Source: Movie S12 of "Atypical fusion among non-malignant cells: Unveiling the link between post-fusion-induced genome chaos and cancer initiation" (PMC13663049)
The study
The authors co-culture two populations of non-transformed human breast epithelial cells (M13SV1), one carrying H2B-mCherry and one H2B-GFP, pick double-labelled hybrid clones that arose by spontaneous cell fusion, and follow their nuclei, divisions and gene expression over early and late passages.

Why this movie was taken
It is one of a set of live recordings following the fates of individual hybrid cells. The caption describes the followed cell as having a macronucleus, but not where it lies in the frame. The view is a single-panel 3D rendering. The solid red-to-yellow surfaces are presumably H2B-labelled chromatin; what the different hues mean is not stated. Magenta is presumably Tubulin Tracker Deep Red (microtubules). According to the methods, 3D imaging used confocal z-stacks (0.25 µm slices, 63x, 37 °C, up to 24 h) after a double thymidine block, followed by deconvolution. Clone, passage and frame interval are not given, and no clock is printed. Scale bar 10 µm.

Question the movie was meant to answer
What happens to the followed hybrid cell and its nuclear material during the recording?

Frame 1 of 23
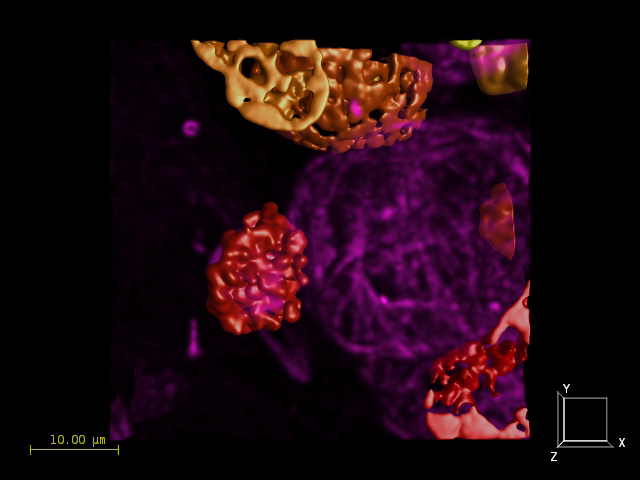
These are hybrid breast epithelial cells, made when two M13SV1 cells fused and pooled two genomes, and often two centrosome sets, in one cytoplasm. H2B sits in nucleosomes, so the solid surfaces presumably outline chromatin, while the tubulin dye shows the microtubules that position nuclei in interphase and build the spindle in mitosis. Normally chromosomes condense, attach to a bipolar spindle and separate equally. A hybrid with an enlarged nucleus has more chromosomes to sort and perhaps extra spindle poles, so it might divide, missegregate, fail to divide or die. The thymidine block should bring cells toward mitosis together, and the recording tests which fate follows.

At the start, one cell is probably already in mitosis and building a spindle. Its compact chromatin mass, about 11.5 by 15 µm, is broken into knobs like condensed chromosomes; tubulin lies over its middle, and a faint tubulin cone tapers away from one side. Early chromatin collapse in a dying cell would also look knobby, and the cone could be the cell's own edge, so this is not certain. Beside it, a large rounded cell, at least 25 µm across, holds a mesh of fine microtubules with a few bright foci, possibly organizing centres, but no spindle. Little chromatin is rendered within it, perhaps because its nucleus falls below the surface threshold. Other nuclei have open, lattice-like chromatin more typical of interphase, though the volume edge cuts through them. Which nucleus is the macronucleus cannot yet be decided.

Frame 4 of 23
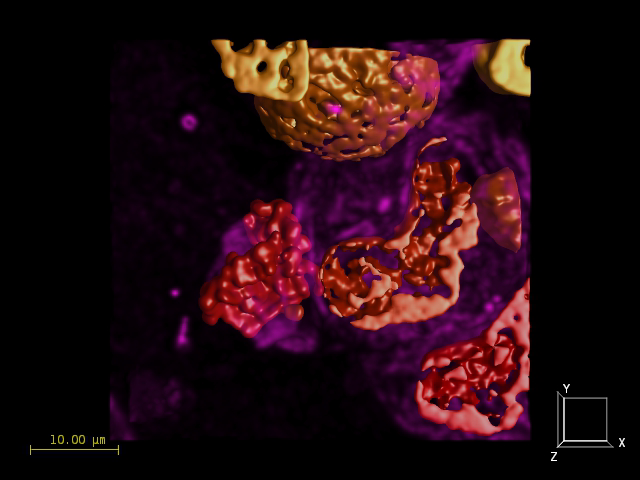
The mitotic cell is probably in prometaphase and enlarging its spindle. Tubulin grows into broad caps on two opposite sides of the chromatin, while the knobby mass turns from a rounded cluster into a slanted, angular one without shrinking; its outline stays near 120 µm². This fits microtubules capturing chromosomes and pulling them into new positions, and makes a dying nucleus less likely, since collapsing chromatin would be expected to shrink. A further tubulin patch lies between the mass and its large neighbour, but it cannot be told apart from that neighbour's own microtubules. A small chromatin piece lies just off the mass in the second frame and stays near its edge, perhaps a chromosome not yet gathered in.

The large neighbouring cell looks to be in interphase. Its nucleus, missing earlier, appears in one step as a bent, lobed body about 18 by 21 µm with lattice-like chromatin. That abrupt appearance, with flat cut faces, means it probably moved into the imaged volume or crossed the surface threshold; it did not form then. A bright tubulin focus and fibres lie in its notch, possibly an organizing centre indenting it. It is now a candidate macronucleus.

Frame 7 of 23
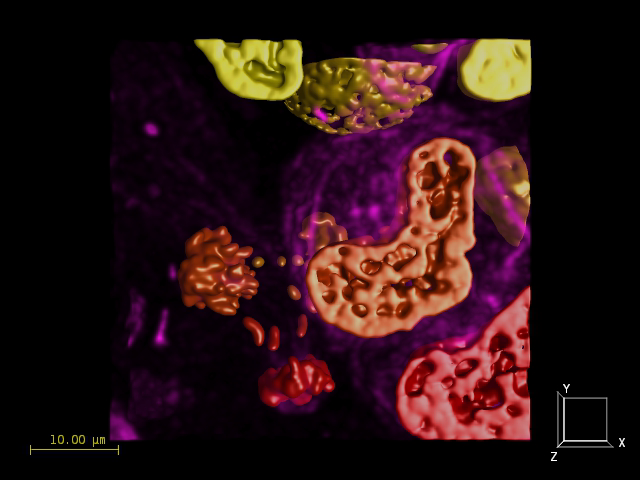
The mitotic cell has entered anaphase, and its chromosomes are probably being pulled toward three poles. First the mass spreads to about 14 by 18 µm and chromosome arms stick out beside a cone of microtubules. Within one frame step it then splits into a cluster about 9 by 10 µm, a smaller one about 15 µm away, and an apparent third, partly hidden by the bent nucleus. At least seven pieces are strung between all three, presumably lagging chromosomes.

Extra centrosomes inherited through fusion could build such a spindle, though pole splitting is also possible. Chromatids attached to two poles at once would be tugged both ways and left behind. The unequal clusters predict aneuploid daughters, and stranded pieces could form micronuclei. The earlier two-sided tubulin signal probably missed a third pole, which is still not resolved. Tubulin around the clusters is now weak, perhaps because spindle microtubules are shortening. The bent nucleus stays in interphase, making the dividing cell the likelier subject.

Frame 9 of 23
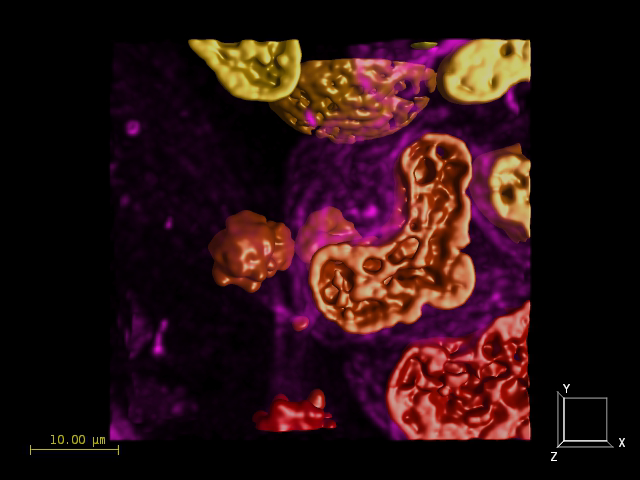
The cell has passed from anaphase into telophase, and the third chromatin mass, now clear beside the bent nucleus, strengthens the case for three-way segregation. The knobby arms on the clusters merge into smoother lobes, probably as chromosomes pack together and nuclear envelopes begin to reform. The lower set moves on to the edge of the imaged volume, at least 19 µm from the left one. The left set first stays apart from the third, then swings back until they nearly touch in this view, their centres about 9 µm apart.

Most stranded pieces can no longer be told apart: two draw close to the lower set and then merge with it in this view, while one about 2 µm across remains at a tubulin focus. Fibres first link this focus to the left set, and a broader band then runs from it toward the lower set, so central-spindle microtubules are probably being gathered from more than one direction. A cleavage furrow across the lower band alone would give one daughter two chromatin masses and make it binucleate; the fibres toward the left set argue for another furrow. Without a membrane marker, both are guesses. The remaining piece could become a micronucleus.

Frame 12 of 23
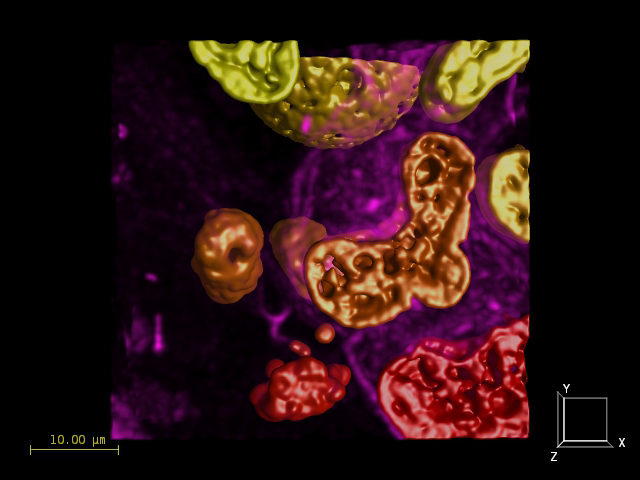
The dividing cell is going through cytokinesis, and the tubulin now suggests it is being cut in three directions. The broad fibre band above the lower chromatin set collapses within one frame step into a bright Y, which persists with one arm toward each set. In a bipolar hybrid division filmed the same way, the central spindle narrows into one straight bridge, so the Y looks like its three-armed counterpart, with furrows squeezing microtubules into bridges. This weakens the idea of a single furrow and a binucleate daughter, although without a membrane marker neither completed furrows nor three daughters are shown.

The left and third sets become smooth and rounded, the left with a central dimple, consistent with chromatin decondensing as nuclei reform around former pole positions. The lower set drifts back about 3 µm toward the Y, probably as its daughter relaxes and spreads, and stays knobbier.

Two pieces lie outside it. An elongated one near the Y's stem is probably the piece that had been at the tubulin focus, moved about 4 µm toward the lower set. A round one, about 2 µm, detaches from the edge of the lower set and moves away, so it was never securely incorporated. Both are micronucleus candidates.

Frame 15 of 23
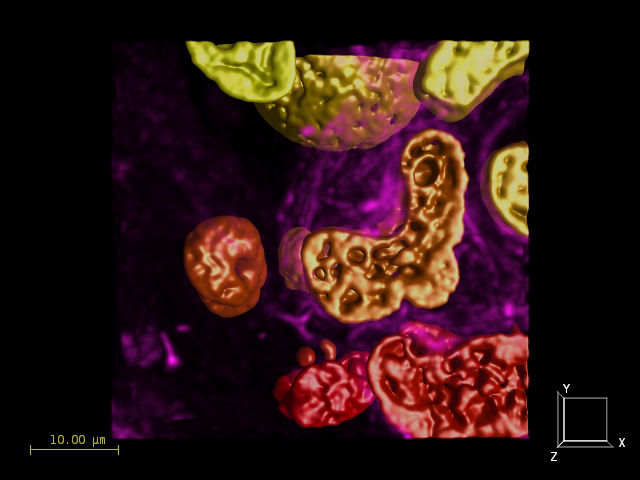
The daughter nuclei are re-forming, and some chromatin is being left outside them. The left nucleus swells from about 8 by 11 to 9 by 11.5 µm and its dimpled surface becomes grooved, while the lower set's knobs blend into a broader folded mass. This fits early G1: in other cells, a resealed envelope imports proteins and chromatin loosens, and folds can remain where chromosomes did not pack evenly.

A knob on the lower set separates into a round body about 2 µm across, beside the elongated piece, and both stay apart from it. This strengthens the micronucleus reading, though a thin chromatin link could fall below the surface threshold. The earlier round piece passes behind the bent nucleus and is lost from view, so its fate is unknown.

The tubulin Y persists, shifting about 2.5 µm along with the lower set, so the bridges probably still join the daughters and abscission is not shown. The third set is increasingly hidden by the bent nucleus, so its growth cannot be judged.

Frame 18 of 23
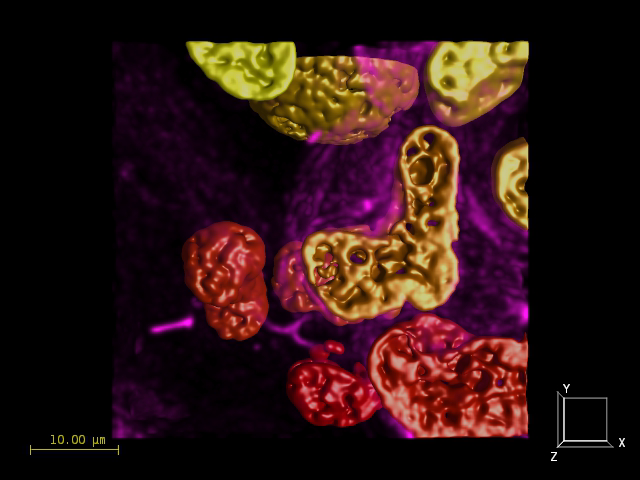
The three daughter nuclei are moving further into early G1 and taking on irregular shapes; how many cells hold them is not shown. The left nucleus changes most. A lower lobe about 6-7 µm wide, already hinted at by a seam, emerges over two frame steps and then holds, making the outline about 9 by 13 µm. The nucleus may be bilobed, as when an envelope reforms around unevenly gathered chromosomes, or a second nucleus may be sliding out from behind it. The lower nucleus becomes a more even oval with open hollows, and the third, more exposed again, shows similar grooves, so decondensation seems to proceed in all three.

The two stray chromatin pieces come together until they touch or overlap in this view, but stay outside the lower nucleus, still favouring micronuclei. They lie at the end of the Y's stem. The Y persists and its stem leans toward them, so abscission is still not evident; in other cells, chromatin trapped in a bridge can delay it [PMC8699595], but trapping is not shown here.

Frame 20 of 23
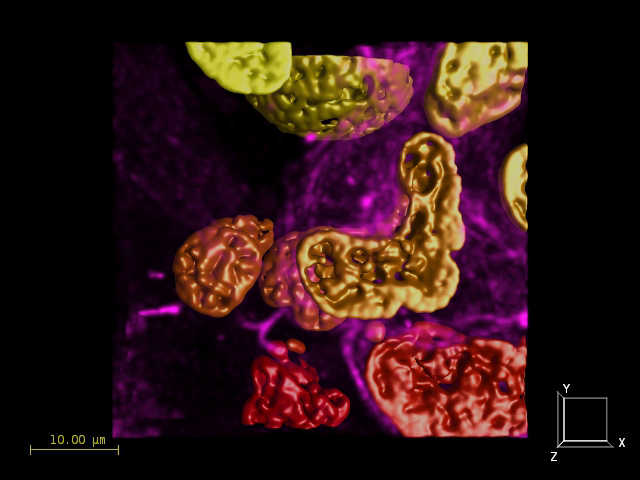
The daughter nuclei seem to be spreading and shifting after mitosis while their cells are still tethered, and they are not settling into smooth ovals. The left nucleus loses its lower lobe in one frame step, becoming a broad body about 10 µm across with deep radiating grooves, as a smaller lobe shows behind its upper side. Rotation of one lobed nucleus fits this better than a lobe dissolving and another forming, though a separate rear nucleus remains possible. The third nucleus also proves lobed: a second part about 5 µm wide comes out along the edge of the bent nucleus, and one arm of the Y points into the cleft between its two parts. It may be one bilobed nucleus or two.

The lower nucleus moves about 4 µm away from its large neighbour and turns angular and deeply folded, so its even oval did not last; uneven chromatin packing or mechanical pull could do this, and the volume edge may cut it. The Y persists and its stem now ends on one stray piece, making chromatin trapped in the bridge more plausible but unproven. The two pieces separate, then approach again, still outside the nucleus.

A round body about 2 µm emerges below the bent nucleus, possibly the lost micronucleus candidate.

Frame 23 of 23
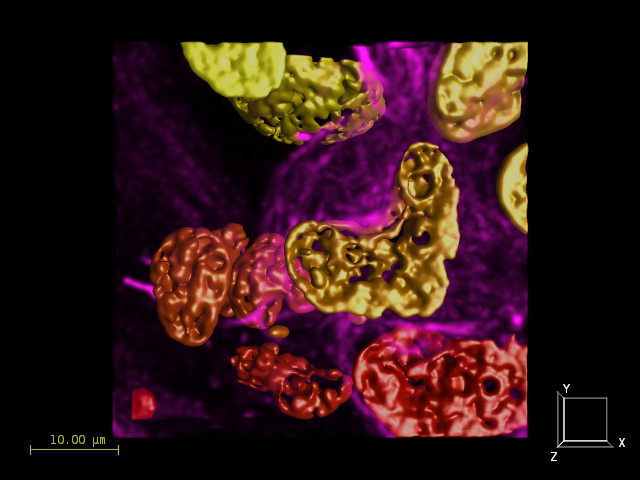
The dividing hybrid ends the recording with three unequal, misshapen nuclear masses and at least one chromatin piece still outside them. The left nucleus regains its lower lobe, again about 9 by 13 µm, while a rear lobe stays visible; this return favours a turning, lobed nucleus, although two overlapping nuclei remain possible. The third keeps its two parts, and it and the left nucleus now lie almost in contact, so they could share one daughter. In MCF10A breast cells, cytokinesis often fails during or after spontaneous tripolar mitosis and leaves polyploid cells [PMC13325660]; nothing here shows whether that happened.

The lower nucleus stretches to roughly 14 by 6 µm and becomes riddled with gaps. Uneven envelope reassembly could explain this, but non-dividing neighbours also look more porous, so fading H2B signal probably contributes. The round stray piece meets its edge, perhaps rejoining it; the elongated piece stays separate, the stronger micronucleus candidate.

The Y persists, then its centre shifts toward the third nucleus and it loses its distinct stem in the last step. The bridge may have been severed or turned; one frame cannot establish abscission. The bent nucleus never divides.

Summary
Fusion gives a hybrid cell two genomes and possibly extra centrosomes, yet equal division needs two spindle poles. Only frame numbers are available. In frame 1 the dividing cell's chromatin, presumably H2B-labelled, is already condensed into knobs, with tubulin over it and a faint cone at one side. By frame 4 tubulin caps two opposite sides while the chromatin rearranges without shrinking, as in prometaphase. By frame 7 the chromosomes have separated into three unequal sets, with at least seven pieces stranded between them, probably pulled by three poles that were never directly resolved. In frames 8-9 the sets become compact, and in frame 10 tubulin gathers into a Y between them, probably central-spindle bundles squeezed by furrows. In frames 13-20 the nuclei re-form with lobes and folds while small chromatin pieces remain outside. By frame 23 three misshapen nuclear masses remain, two almost touching, and the Y has lost its stem. Neighbouring nuclei, including the large bent one, stay in interphase, so this view holds no normal division for comparison. In the bipolar hybrid division of Movie S1, chromatin forms two sets joined by one straight bridge, which supports reading the three sets and the Y as a three-way division.

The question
The movie answers this largely for the division and only partly for the daughters. The deposited recording is identical to Movie S3, which the authors caption as a hybrid cell undergoing tripolar mitosis, so the dividing cell is almost certainly the subject. It divides unequally three ways with lagging chromatin (frame 7), and its material ends in three irregular nuclear masses plus at least one outside piece, a micronucleus candidate (frames 12, 18, 23). Its daughters are probably aneuploid, but chromosomes were not counted. Three daughter cells are not established: no membrane is marked, abscission is unproven, and the left and third nuclei may share a cell, as when cytokinesis fails during or after tripolar mitosis in MCF10A cells [PMC13325660]. The cell is already condensed at frame 1, so a macronucleus is never seen in it, and because one recording carries two captions, the macronucleus caption may belong to another recording. The bent nucleus simply stays in interphase. Later survival is unknown.

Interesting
1. The tubulin Y lasts from frame 10 to 22 and may be a three-way midbody that keeps daughters connected. I am fairly sure it marks cytokinesis, less sure of three furrows. Membrane and CEP55 or MKLP1 labels, with longer imaging, would show which bridges are cut.

2. Stray chromatin lies beside the lower nucleus and, around frame 20, at the stem's end. It could be a micronucleus or chromatin trapped in the bridge, which delays abscission in other cells [PMC8699595]. That at least one piece lies outside the nucleus is fairly sure; trapping is speculative. Lamin B, LAP2β and centromere labels would separate these, and Aurora B inhibition would test a checkpoint delay.

3. The bent nucleus keeps its notch, facing a tubulin focus and fibres, throughout its visible period. Centrosomal microtubules may indent it, or two parental nuclei may have merged incompletely. I have low confidence in either cause. Pericentrin staining and brief nocodazole treatment would test the first; parental H2B labels, imaged separately, the second. The hues here cannot serve for that, because they follow each object's position in the field and change with time for the same nucleus.

